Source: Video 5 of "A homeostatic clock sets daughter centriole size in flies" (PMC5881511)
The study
The authors use live fluorescence microscopy of early Drosophila melanogaster embryos to measure how daughter centrioles grow, and test what the kinase Plk4 does in this. The embryo is a syncytium; during nuclear cycles 10-14 most nuclei and their centrioles lie in a monolayer at the cortex.

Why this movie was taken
It is a descriptive movie of mother centrioles, made when setting up a second, distance-based way to measure daughter centriole growth. The living embryo expresses Asl-GFP, which the authors use as a mother centriole marker. Single channel, shown in grey, one panel, by 3D structured illumination microscopy (stacks of six slices 0.125 µm apart, 21°C). Whether frames are projections, and the exact nuclear cycle, are not stated. The printed clock runs from 0 to 80 sec; about 9 distinct images suggest roughly 10 s steps. Scale bar 1 µm.

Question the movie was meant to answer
How are mother centrioles oriented relative to the embryo cortex, and does that orientation change or stay the same over time?

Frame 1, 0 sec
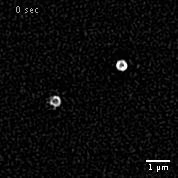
Each mother centriole here stands nearly end-on to the viewer. Asl-GFP surrounds it as an almost circular ring with a dim centre, about half a micron across, and a barrel tilted well over would instead give an ellipse or a bar. If the optical plane lies parallel to the overlying cortex, as is usual for this kind of imaging, the long axes of both barrels point roughly perpendicular to the embryo surface.

A fly centriole is a short, ninefold-symmetric microtubule cylinder. Asl coats the mother's outer wall, where, from other work, it helps recruit Plk4 and pericentriolar material. Plk4 selects one site on that wall, and a daughter with a Sas-6/Ana2 cartwheel grows out at a right angle. An upright mother should therefore extend its daughter parallel to the cortex, so that mother-to-daughter distance can report growth, provided the mother does not tip. The movie probes that stability over 80 seconds.

The two mothers lie about 3 µm apart and could be the separated centrosomes of one nucleus, but no nucleus is labelled to confirm this. Daughters are not identifiable, as expected if they have not yet acquired much Asl. One ring is dimmer and ragged on one side, which may reflect focus or reconstruction rather than less Asl.

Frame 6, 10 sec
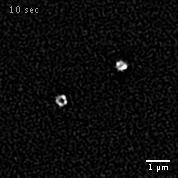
One mother centriole shifts sideways while staying upright, so its position and its orientation can change independently. It moves about 0.25 µm toward its neighbour in 10 s, yet its Asl-GFP still forms a nearly round ring with a dark centre. The neighbour hardly moves, so this is not drift of the whole embryo. Forces on the centrosome, such as dynein and motors pulling on astral microtubules or cytoplasmic flow, probably cause the shift, but neither is labelled. A single step cannot tell directed travel from jitter.

The moving mother's ragged rim has closed up, which suggests focus or reconstruction made the fringe, although its Asl is still weakest on the side facing away from its neighbour. The stationary mother has lost its clear centre. Its Asl now looks like two bright sides with a narrow slit between them, and its outline has narrowed by about a fifth in one direction. Fly centrioles are short, about 175 nm in cultured cells (PMC6110610), so a tipped one should narrow and fill its core rather than lengthen. A real tip therefore fits, and so would blur from movement or a focus shift during acquisition; this frame cannot separate them.

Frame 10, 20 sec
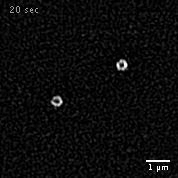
Both mother centrioles are upright at 20 sec, and the apparent change in the stationary one has reversed. Its Asl-GFP again forms a round, open ring of about half a micron, so the slit seen at 10 sec was either a brief wobble or, more likely, a focus or acquisition effect. It was not a lasting tip.

The mobile mother has moved back about 0.2 µm, away from its neighbour, undoing most of its earlier step. That reversal argues against steady travel and fits a centrosome jostled about a mean position, probably by fluctuating pulls on its astral microtubules or by local cytoplasmic flow. Its ring stays closed and its outline nearly round. The core looks slightly elongated, which would allow at most a small tilt and is within the variation already seen between frames.

So these barrels shift sideways while keeping their axes nearly fixed. Something probably resists tipping, perhaps the surrounding pericentriolar material and its microtubules, but this movie cannot identify it.

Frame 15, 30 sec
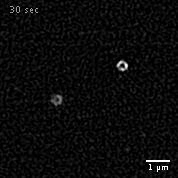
The mobile mother centriole has probably shifted in depth, along the axis perpendicular to the image, while staying close to upright. Its Asl-GFP drops by about a third, almost equally on the sides facing toward and away from its neighbour, and its core fills in and loses contrast, yet a ring of roughly half a micron remains. It has moved sideways by only about 0.05 µm, far less than in the two earlier steps.

Loss of Asl this large in 10 s is unlikely but cannot be dismissed outright. In these embryos about half of the Asl-GFP on mother centrioles is immobile and about half exchanges with the cytoplasm (PMC4046630). The neighbour keeps a bright, round, open ring but also loses about a fifth of its signal, so bleaching probably contributes to both, with defocus adding the rest in the mobile mother. A slight tip would also fill the core, so the neighbour gives the firmer evidence for a held orientation here.

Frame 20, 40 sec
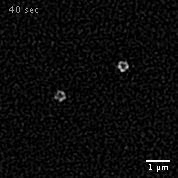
Both mother centrioles remain upright as the mobile one jumps sideways again, by about 0.2 µm, which brings the pair closer, to roughly 2.9 µm apart. Its neighbour moves only about 0.05 µm. The renewed approach, after the earlier step in and back, still fits jostling about a mean position, probably by uneven microtubule pulls or local flow, better than steady travel.

The mobile mother's ring looks sharper and its core darker, but its total Asl-GFP has not risen, and the side away from its neighbour stays the weaker one. Better focus on the same amount of visible Asl explains this; nothing shows Asl reloading. The neighbour loses roughly another seventh of its signal and its ring looks lumpy, but it stays open and about half a micron wide. Bleaching, focus or reconstruction noise could explain that, and the lumps should not be read as the centriole's ninefold symmetry. Both keep an open core, which a centriole lying well over would lose.

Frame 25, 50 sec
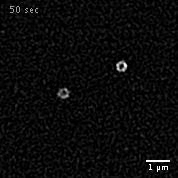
The mobile mother centriole makes a second sideways step toward its neighbour, about 0.17 µm, and both barrels stay upright. The neighbour also shifts about 0.07 µm inward, so the pair is now roughly 2.7 µm apart, the closest so far. Two consecutive inward steps weaken my earlier reading of jostling about a fixed mean. Slow wandering or a short directed pull now fits as well, probably from microtubule motors or local flow, and later frames must decide between them.

The neighbour's Asl-GFP brightens by about a quarter into a clean, round, open ring, so part of its dimming at 40 sec was reversible and came from focus or reconstruction. It is still well below its level at 20 sec, so bleaching may account for the rest. The mobile mother's Asl stays fainter, with small points on its rim, but it encloses a dark core and its outline is only slightly wider in one direction. A small tilt remains possible. The rim points are too weak and irregular to call a daughter.

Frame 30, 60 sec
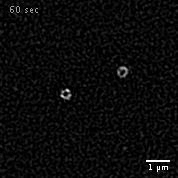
The neighbour, the steadier mother centriole until now, makes its own large sideways shift and stays upright. It moves about 0.24 µm in 10 s, yet its Asl-GFP still forms a nearly round, half-micron ring. I should correct the idea that only one mother is mobile: both can move while holding their axes. The neighbour's core looks slightly oblong but is open and dark, so at most a modest tilt is likely.

Most of that shift runs across the line joining the pair, while the other mother moves only about 0.1 µm. A direct pull between the two would not explain this; separate microtubule forces or local cytoplasmic flow are more likely. The gap still narrows for a third step, to about 2.5 µm. That could be slow drift together, or chance, since each change is no larger than the steps the mothers make in other directions.

The originally mobile mother's ring becomes crisp around a clear core, but its total Asl-GFP is unchanged, so it has come into better focus rather than gained Asl. Its neighbour loses about a third of its signal. Such a sharp drop in one mother alone fits a depth change or reconstruction difference on top of shared bleaching.

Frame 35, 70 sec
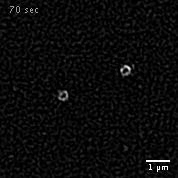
Both mother centrioles move apart while staying upright, which ends the three-step approach. Each shifts outward by about 0.12-0.14 µm, almost exactly along the line joining them, so the gap widens from about 2.5 to 2.8 µm. This makes fluctuation in spacing the simpler reading of the earlier approach. Opposite, nearly equal steps rule out whole-embryo drift as the cause. They could reflect outward dynein pulls, pushing between overlapping microtubules, or chance, and one interval cannot separate these.

Asl-GFP still encircles a dark core in both mothers, which a strongly tipped barrel would lose. The originally mobile mother dims by about a fifth, looks ragged on the side away from its neighbour, as it did before, and is somewhat oval, so a modest tilt there is possible. The neighbour brightens slightly; a small depth change is likelier than exchange of Asl. A speck about 0.4 µm from the neighbour's centre stands out above the background, but it is new in this frame. Daughters in these embryos do not take up Asl while they assemble, only at about the time they separate from their mothers (PMC4046630), so I would not count it as one.

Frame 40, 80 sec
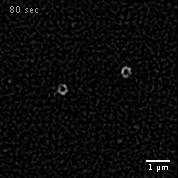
Both mother centrioles end the 80 seconds upright, even though the originally mobile one makes another large sideways step. It moves about 0.26 µm, mostly across the line joining the pair, while its neighbour moves only about 0.07 µm. The gap changes little, from roughly 2.8 to 2.7 µm, so the outward movement at 70 sec did not continue as separation. Independent, fluctuating microtubule forces or cytoplasmic flow remain the likeliest cause.

Both rings dim again and are uneven, the mobile mother's still weak on the side away from its neighbour and the neighbour's weak on one stretch. Each now gives little more than a third of the Asl-GFP signal it had at 0 sec, a shared decline that fits bleaching. Both cores stay dark, allowing at most a modest tilt. The speck beside the neighbour is gone, which supports not counting it as a daughter.

For these two mothers, the orientation holds while the position wanders, so a daughter growing from the side should stay roughly parallel to the cortex and be measurable by distance. Small tilts, and spin about the barrel's own axis, cannot be excluded.

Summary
Each mother centriole carries Asl on the outer wall of its microtubule barrel. From other work, Asl there helps recruit Plk4 and pericentriolar material, and a daughter grows from one side at a right angle. An upright mother thus places its daughter in a plane parallel to the cortex, so mother-to-daughter distance can report growth.

From 0 to 80 sec both mothers stay close to end-on, each with a roughly half-micron Asl-GFP ring around a dim or dark core. Their positions wander by up to about 0.26 µm per 10 s, ending about 0.6 and 0.3 µm from where they began. The gap goes from 3.1 µm at 0 sec to 2.5 µm at 60 sec, then to 2.8 at 70 sec and 2.7 at 80 sec. Microtubule forces or cytoplasmic flow probably move them.

Asl-GFP signal falls in both mothers to little more than a third of its starting level, with a half-time near one minute. Bleaching is the likeliest cause; smaller independent changes, such as the sharpening of one ring at 60 sec or the drop and return of the other at 40-50 sec, fit focus or reconstruction. No daughter is identifiable, as expected because daughters in these embryos take up Asl only at about the time they separate from their mothers (PMC4046630).

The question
Both mothers stand with their long axes roughly perpendicular to the image plane, and no lasting change of orientation is visible over 80 seconds. The round or nearly round rings with dark cores at 20 and 60 sec show it best, and the cores are still open at 80 sec. The slit at 10 sec is the one frame that could be a real tip of one mother: its core fills and its outline narrows, as expected for a short barrel leaning over. It is open and round again 10 s later, so it was either a brief wobble or blur. One mother also looks somewhat oval at 70 sec.

The movie answers the question partly. Stability is clear for two centrioles at this resolution. The cortex is not visible, so "perpendicular to the cortex" assumes an optical plane parallel to it. Other work in these embryos supports that: mothers point along the imaging axis and daughters grow in the image plane (PMC8767211). Because fly barrels are short, about 175 nm in cultured cells (PMC6110610), tilts of up to perhaps 30° could go unnoticed, as could spin about their axes.

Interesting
1. The line joining the two mothers turns in plane by about 13°, but unevenly: about 29° at 0 and 20 sec, 25° at 40 and 50, 21-22° at 60 and 70, and 15° at 80. Half of the turn comes from the last step, and independent wandering of the two mothers could produce it by chance. If they belong to one nucleus, their axis may be rotating over its surface. Labelling nuclei and microtubules and following many pairs for longer would test this.

2. The mothers move sideways by up to about half a ring width per 10 s without lasting tipping. Pericentriolar material, microtubules or the nuclear envelope, to which dynein tethers these centrosomes in other work (PMC8767211), may anchor their orientation more tightly than their position. I am fairly sure of the decoupling, not of the anchor. Depolymerising microtubules or depleting Cnn or Spd-2, while measuring tilt in 3D with markers for both barrel ends, would test it.

3. The more mobile mother's Asl is weakest on nearly the same side, broadly facing away from its neighbour, in eight of nine images, although it moves; its neighbour does not share this pattern in the same images. That argues against random noise or one fixed reconstruction artefact. A lasting gap in Asl or a small constant tilt would fit, and either would suggest that this mother spins little about its axis. Uneven Asl could bias where Plk4 settles, but my confidence is low with one centriole. Repeated imaging of the same mothers by another super-resolution method, with labelled Plk4 or Sas-6, would show whether the gap is real and relates to the daughter site.

